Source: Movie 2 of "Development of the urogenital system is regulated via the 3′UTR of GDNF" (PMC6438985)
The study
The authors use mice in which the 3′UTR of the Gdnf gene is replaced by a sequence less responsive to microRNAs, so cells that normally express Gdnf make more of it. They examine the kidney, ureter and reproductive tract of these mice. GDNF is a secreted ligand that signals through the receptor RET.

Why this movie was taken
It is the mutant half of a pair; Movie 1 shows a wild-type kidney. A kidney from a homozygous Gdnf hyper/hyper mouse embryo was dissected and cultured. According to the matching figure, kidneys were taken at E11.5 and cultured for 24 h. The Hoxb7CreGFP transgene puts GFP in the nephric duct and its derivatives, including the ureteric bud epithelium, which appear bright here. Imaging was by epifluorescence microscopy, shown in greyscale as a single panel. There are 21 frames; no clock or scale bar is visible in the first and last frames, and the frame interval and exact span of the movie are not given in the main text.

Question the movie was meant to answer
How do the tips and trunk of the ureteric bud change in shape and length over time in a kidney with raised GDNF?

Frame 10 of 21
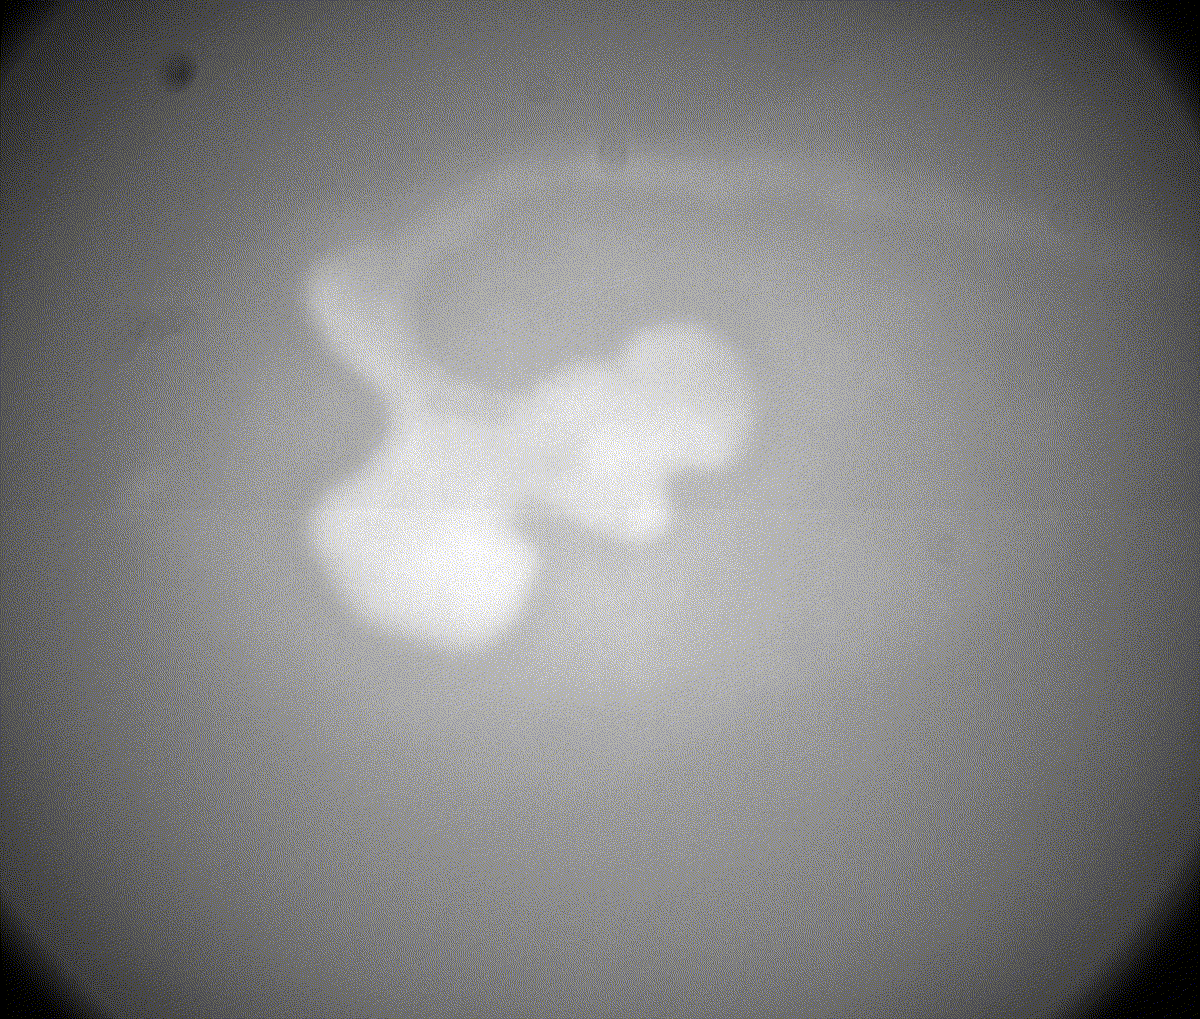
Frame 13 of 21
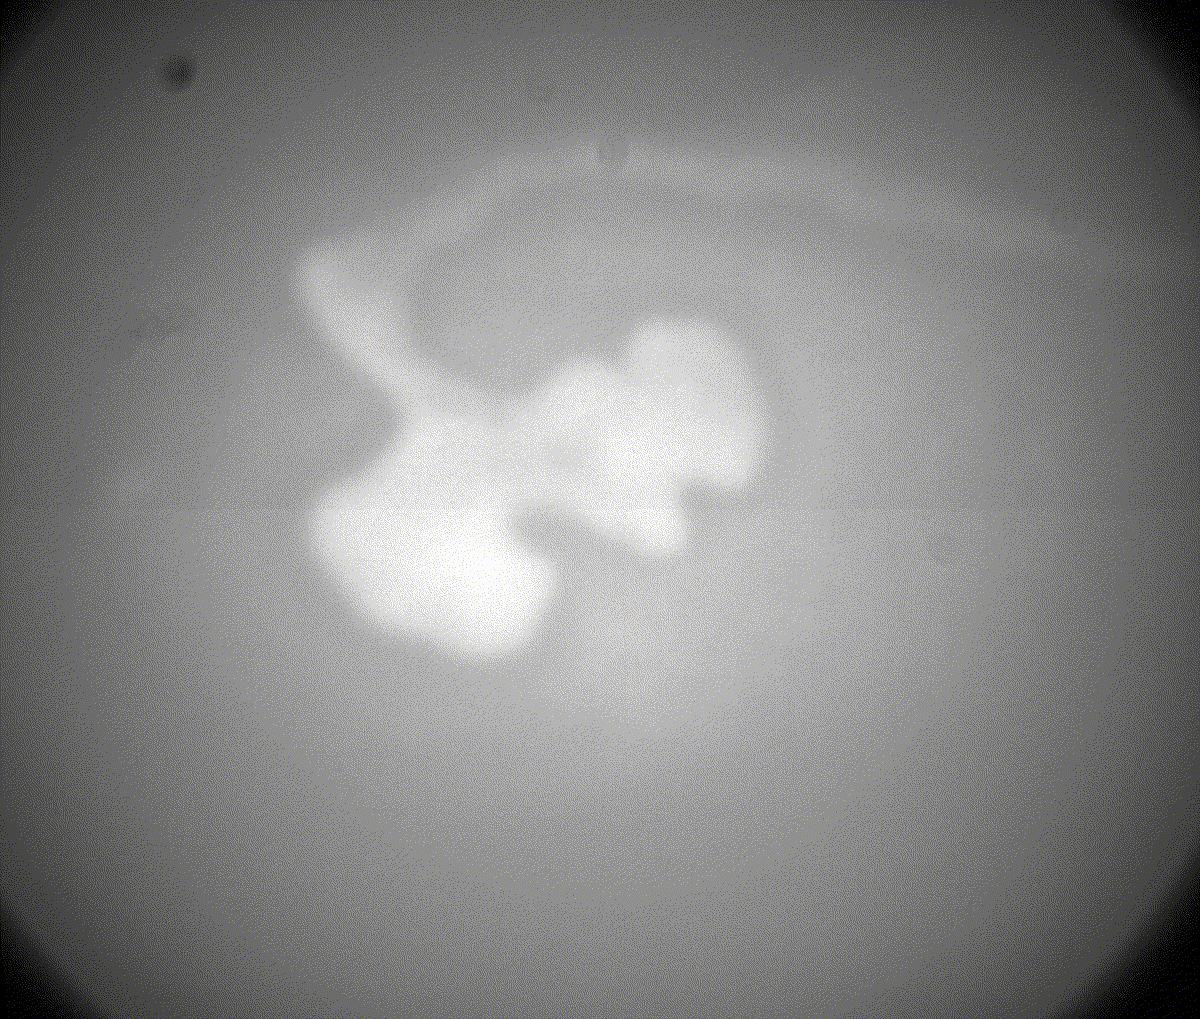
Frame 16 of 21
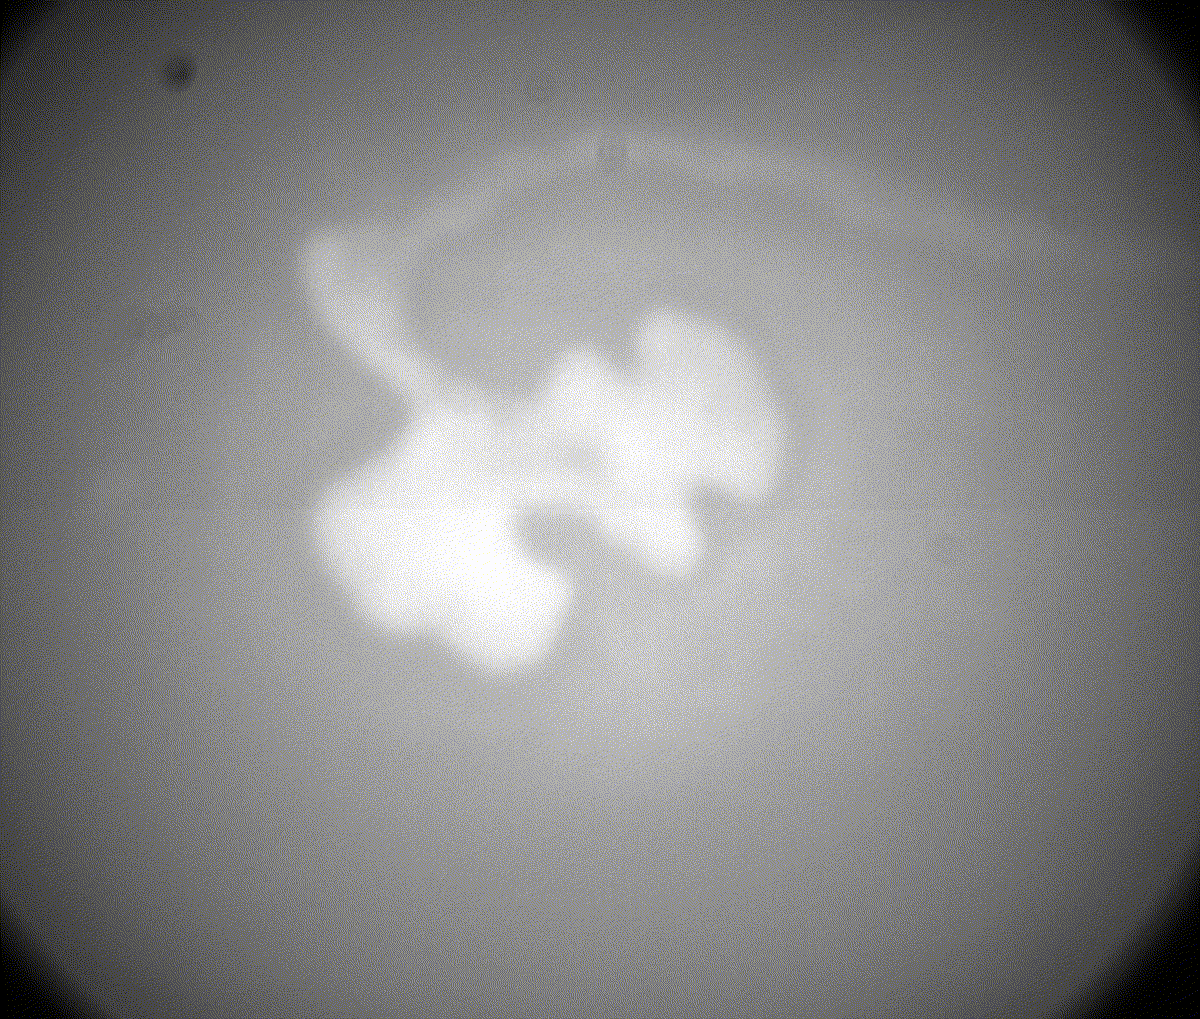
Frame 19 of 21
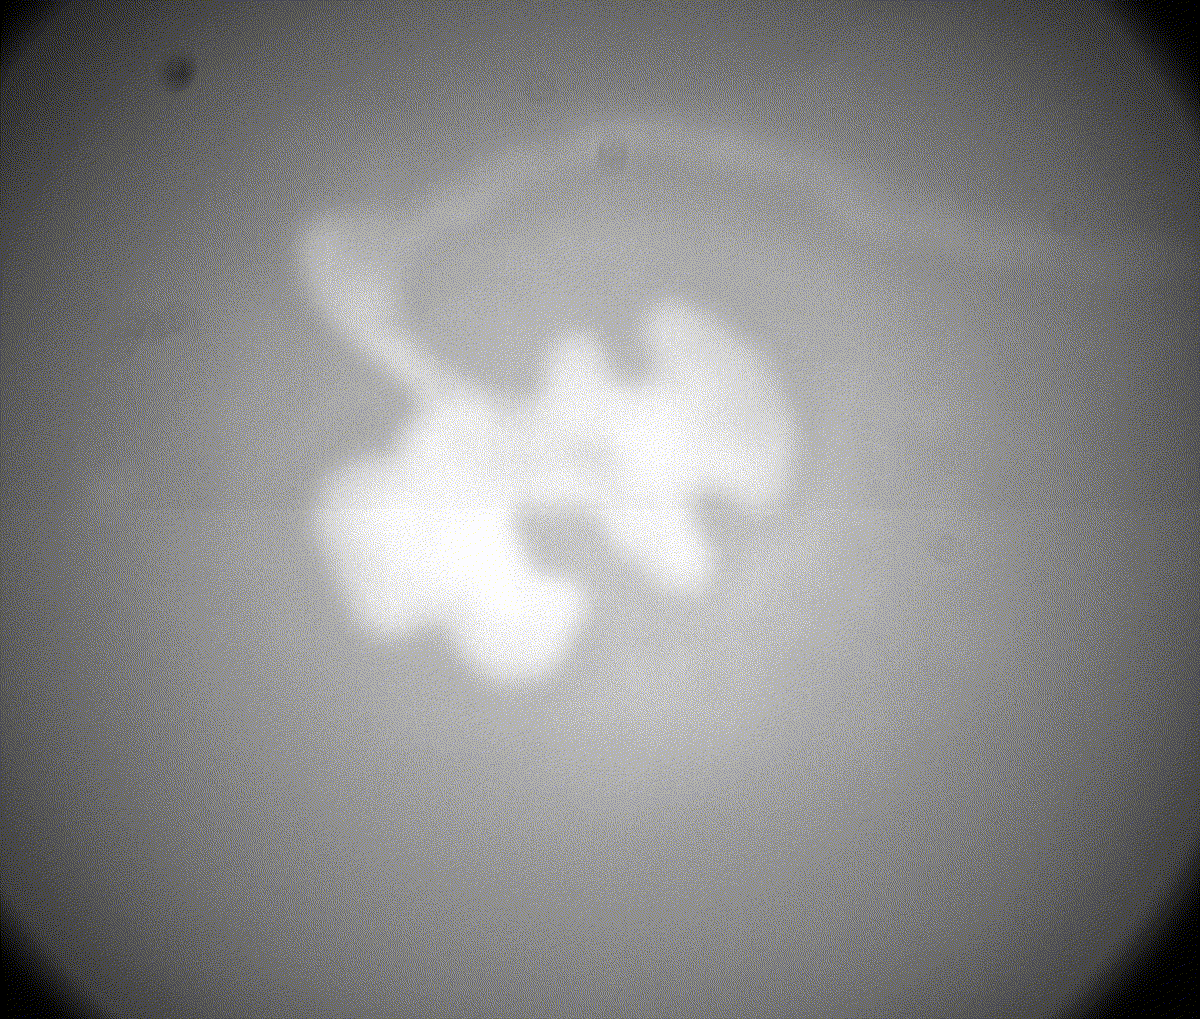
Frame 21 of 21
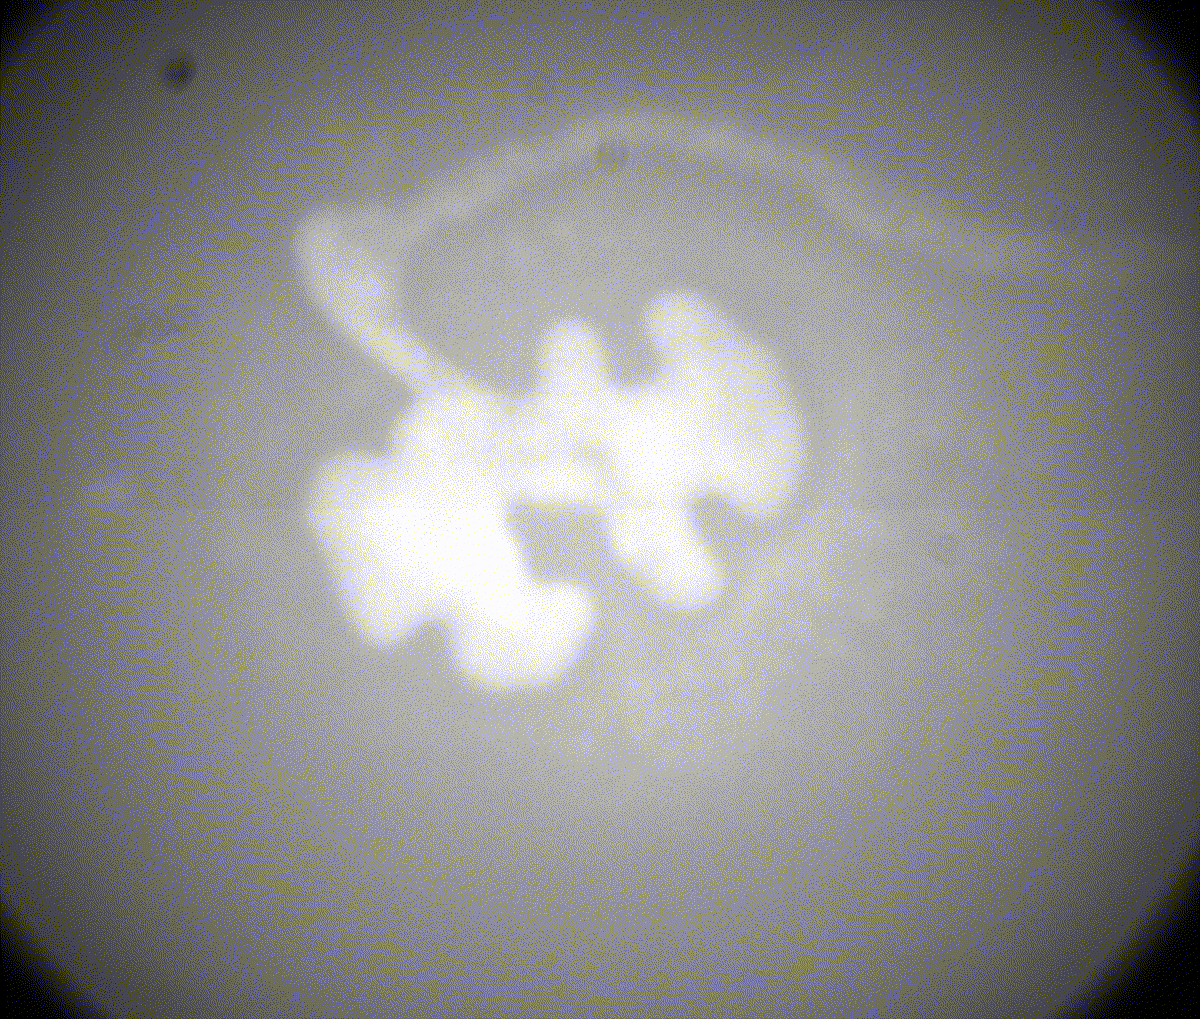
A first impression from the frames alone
A new branch arises from the flank of an existing branch opposite the lower lobe. Seen: a low shoulder on the duct-facing flank becomes a knob by about frame 10 and a finger by frames 19-21. It lies roughly across the branch from the lower lobe, so the far lobe, finger and lower lobe form a three-way node. Known: ureteric buds mostly branch terminally. Lateral branching is less common but occurs in cultured kidneys, and the paired wild-type kidney also grows a small flank bud. Inference: this could be a delayed third arm of a trifurcation, made possible by an enlarged tip domain, or trunk cells regaining tip behaviour under high GDNF. The opposite placement favours a delayed trifurcation, but a flat projection cannot decide.

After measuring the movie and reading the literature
Cultured mutant kidney sprouts an ordinary side bud
In the one high-GDNF mouse kidney filmed, a finger-like bud does grow from the side of a swollen ureteric branch, but the paper's own figure shows the same bud, the one normal kidney grows a smaller side bud too, and side and three-way branches are already published in normal cultured kidneys.

Cause and cell origin cannot be tested here: there is one kidney per genotype, no tip marker, no lineage label and no depth. What can be said is about shape.

The bud is real, one event in one mutant kidney. The duct-facing flank of the lobed branch shows an outline bump of only 2-4 px through frame 8, then 6 px in frame 9, 19 in frame 14 and 61 in frame 21. A separating notch appears around frame 12. So it is a shoulder at 9-10, a knob at 12-14 and a finger later. Tissue at the trunk base shifts by up to about 38 px, so I rely on height above the local outline, which drift does not change. Part of the emergence is the neighbouring cleft deepening.

The geometry needs correcting. At the start the site lies across from the lower lobe's apex, inside the swollen end of the branch. But when the bump appears, the lobe's base is already some 50 px further distal, and finally about 70 px. This is a staggered pair rather than a three-way node, which weakens a strict delayed trifurcation.

The most likely account, about even odds, is a late bud from the flank of an enlarged tip. The main rival is a tip that was already budding towards or away from the viewer. A measurement supports that rival: the site is brighter than the neighbouring flank in frames 5-9, before the outline bulges. Local thickening before budding would look the same, so it stays open. Trunk cells regaining tip behaviour is less likely.

The control weakens any link to GDNF. The one wild-type kidney also grows a flank bump, reaching 18 px on the same measure against 61 in the mutant. It is smaller and later, but on a slender stalk, so it is the better example of lateral budding.

The source paper already shows this bud. Fig 4B is this movie flipped, with shoulder, knob and finger at 10, 15 and 20 h, and the text describes 'bud-like structures all over the tips'. It does not single the bud out or count branch types.

The literature makes it ordinary. In cultured E11.5 wild-type kidneys, 29% of branches were trifid and 14% lateral at 24 h, and both were higher in a Cer1 mutant with moderately raised Gdnf. Others mention trifurcation or lateral branching in culture. All that is left as new is the timing of one bud. My score is low: correctly seen, of a known kind, already pictured.

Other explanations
(1) A tip already budding out of the image plane and later swinging or extending into view: about 33%. For: the site's bright patch in f5-9 before the bulge, drifting from x 547 to 573 by f12; widefield projection; tissue shift of about 38 px at the trunk base. Against: the patch is weaker than the lower lobe's (9.6-14.5 in f5-9), and local epithelial thickening would look the same. Not excluded.
(2) Trunk cells regaining tip behaviour (true lateral branch): about 15%. For: the finger is proximal to the fork from onset; the wild type shows a stalk bump. Against: the site began inside the swollen end. No marker.
(3) Only cleft deepening, drift, focus or threshold: about 2%; chord height reaches 61 px at all three levels (58-61).
(4) Node retraction: very unlikely; published as appearing after about 5 days of culture, and it merges forks rather than making a new bulge.
'Delayed trifurcation' in the strict sense is a subcase of the best explanation, about 20% overall, weakened by the 46-77 px offset.

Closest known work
PMC3219680 (opened; Cer1 gain of function), the nearest. Same: time-lapse of cultured E11.5 kidneys; Table 2 (8 kidneys per genotype) gives wild type at 24 h 57% bifid, 29% trifid, 14% lateral, against 45/33/22% with Cer1, which moderately raises Gdnf and Wnt11. Different: Gdnf rise is indirect; not the Gdnf hypermorph.
PMC4760680 (opened): tips sometimes trifurcate; de novo tips from trunks seen in cultured kidneys in rare lateral branching. No GDNF excess.
PMC6484223 (opened): cultured explants trifurcate then bifurcate, reproduced by a GDNF-RET model. No native-locus excess.
PMC4299504 (opened): says trifurcations and lateral branches are seen in time-lapse, citing Watanabe & Costantini 2004 (not opened).
PMC8180252 (opened): same mutant, expanded tips and short trunks; no lateral bud in the passages read.
Left as new: only the frame-by-frame timing of one bud in one mutant kidney.

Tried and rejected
Gradient edge trace failed because its window cut off the finger. Otsu outline merged background in f1-12. First peak search locked onto its window edge in f1-10; onset taken from a check. Early wild-type bump values (f1-7) are segmentation errors. My first reading of the high-pass maps, 'no bright spot at the site beforehand', was wrong: measured in a check, the site is brighter than the neighbouring flank from f5 to f9, so the hidden-tip rival was raised from 25 to 33%. In the same table, lower-lobe maxima for f20-21 sit at the window edge on another lobe and were not used. The fixed dust mark does not exclude tissue drift. Frame interval could not be fixed.

